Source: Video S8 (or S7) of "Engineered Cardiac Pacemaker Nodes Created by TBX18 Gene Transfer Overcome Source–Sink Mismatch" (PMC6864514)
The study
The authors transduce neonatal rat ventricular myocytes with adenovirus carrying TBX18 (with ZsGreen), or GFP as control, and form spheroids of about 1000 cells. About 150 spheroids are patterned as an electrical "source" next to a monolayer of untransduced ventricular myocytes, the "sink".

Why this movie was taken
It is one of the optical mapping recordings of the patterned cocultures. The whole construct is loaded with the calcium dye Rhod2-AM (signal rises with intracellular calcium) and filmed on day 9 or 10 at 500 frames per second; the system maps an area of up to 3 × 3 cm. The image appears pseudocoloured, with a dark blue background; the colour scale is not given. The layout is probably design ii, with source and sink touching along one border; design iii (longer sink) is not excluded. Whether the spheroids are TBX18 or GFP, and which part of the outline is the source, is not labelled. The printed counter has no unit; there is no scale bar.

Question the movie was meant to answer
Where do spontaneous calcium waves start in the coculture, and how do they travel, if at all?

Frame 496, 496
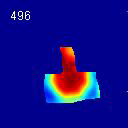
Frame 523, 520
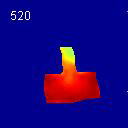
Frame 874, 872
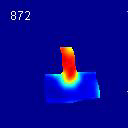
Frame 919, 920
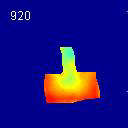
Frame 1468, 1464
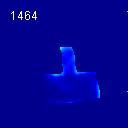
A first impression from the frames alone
The pacemaker site jumps once across the arm's tip during the longest silence and does not return. Seen: at 496 and 872 the tip corner that fired first is already dimming and the front leads on that side. At 1616, 2112 and 4232 calcium rises alone at the opposite corner, and at 3736 and 4040 the front slants the other way. Five beats therefore precede the jump (onset corner seen for four) and eight follow it, with no mixed sequence. Known: intact atrial pacemakers can shift between discrete leading sites as rate changes. Inference: a small engineered tissue holds at least two discrete pacemaker clusters, and the second escaped when the faster one fell silent. The background expects one source, not a hierarchy within it. A light- or dye-induced change at either corner could also cause the jump.

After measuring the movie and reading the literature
Pacemaker wave switches corners once around a pause
In one small lab-made heart pacemaker, the first five calcium waves entered the pacemaker strip from one corner of its tip, and after the longest pause all eight remaining waves came from the opposite corner.

The switch is real; where exactly the pacemakers sit, and why they swapped, is not settled. A fit of a single source with uniform speed places it outside the visible tissue in 12 of 12 beats, so "corner" here means the place where the wave is first seen. A second movie changed site without a pause, so silence is not a general requirement.

In this movie a narrow arm, presumably the spheroid source, drives a wider sheet. All 13 calcium waves are first seen at the arm's free end and all 13 activate the sheet. In beats 2-5 the right tip corner leads the left by 14-20 counts; in beats 6-13 the left leads by 18-21. The sign holds at three thresholds in 12 of 12 beats. Beat 1 is cut by the movie's start, but its mid-arm lag and slant agree with the early group. The direction of travel across the arm turns by nearly 80 degrees and is constant before and after. Opposite gradients over the whole arm and a smooth decay through the pause exclude filtering and splicing.

The right side fires at a steady 152-count interval, once more after 384 counts, then nothing is seen for 800 counts. The left side then leads eight slower, irregular beats. Escape of a slower region after a faster one stops would explain this, but one transition in one construct cannot test it. A burst or triggered activity could explain the early train, and waves could enter from tissue hidden by the mask.

Of four other movies opened, one (s007, probably TBX18) also changes leading site, between two small bright spots, between beats 4 and 5 of 6. Three show no abrupt change.

The source paper classes origins only as source or sink and averages successive transients. Its Fig 5c-ii TBX18 map shows one corner origin resembling the early beats here, so the later site would not be visible. Fig 4 reports asynchronous TBX18 spheroids, which makes several oscillators plausible.

The event is of a known kind. Neonatal rat monolayers change activation sites within a recording (PMC4452796), stem-cell cultures show pacemaker translocations (PMC8920264), and atria jump between two sites with rate (PMC7770336). What is left as new is the setting: an engineered source that kept driving its sink when its leader changed. It also warns that averaged maps can hide a change of leader.

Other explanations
1) Waves enter from tissue outside the drawn mask; the corners are entry points. For: fitted sources outside in 12 of 12 beats; arm about 22 px long against about 28 expected from the mould. Against: the fit assumes uniform isotropic speed, and the right-hand source would lie about 1 mm beyond the arm's side, outside the mould, so near-planar fronts may have biased it. Cannot be settled because outside pixels are blanked. About 35%; the switch of site would still be real.
2) The early train was triggered activity, a burst or a small re-entry that ended, not ordinary pacemaking. For: very regular, about 197 per min at 2 ms, above TBX18 baseline in Fig 6c-ii. Against: no circulating front seen; beat 5 came from the same side after a long interval. About 30%, overlapping with the others.
3) Light or dye silenced the right site. Paper states no phototoxicity observed; right-corner tissue still responds in 8 of 8 later beats, which does not exclude loss of automaticity. About 10%.
4) External pacing early on. No electrode described; beat 5 off-period. About 3%.
5) Filtering, normalisation, compression or splicing. Opposite gradients across the arm and stable sign at three thresholds. Below 2%.

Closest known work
Nearest: PMC4452796 (opened). Neonatal rat cardiomyocyte monolayers, calcium imaging: several activation sites per recording (1.3 on glass, 2.8 on PDMS), with sites marked as each takes over and pauses between bursts. Same phenomenon and cell type; no TBX18, spheroids or source-sink pattern.
PMC8920264 (opened). 'Pacemaker translocations' between consecutive beats in stem-cell cardiomyocyte cultures on electrode arrays. Same phenomenon, different cells, no engineered source.
PMC7770336 (opened). In isolated rat and human atria the leader jumps between two discrete regions as rate is altered. Same kind of jump; intact tissue, drug-driven.
PMC5877903 (abstract only). Model of automaticity in heterogeneous monolayers; background only.
PMC6864514 (source, opened). Same movie, shift not described.
Left as new: the setting only, one source-driven patterned construct that keeps driving its sink through the switch.

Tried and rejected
Source localisation was run after the first draft and came out against placing the foci inside the visible tip (0 of 12 inside). The early local rise at the corner was dropped as proof of a focus, since a passing wave would also give it. The first activation maps used too wide a window; their earliest times and centroids were discarded, arm plane fits kept, origins redone by maximal slope. Splicing and hidden transients during the pause were looked for and not found. No mixed or returning beat was found in 13. s005's second peak per cycle looks like a late upstroke component, so its interval list is not a beat list. Tests that could not be run: raw 500 fps maps, pixels outside the mask, voltage mapping, long recording, ablation or cooling.

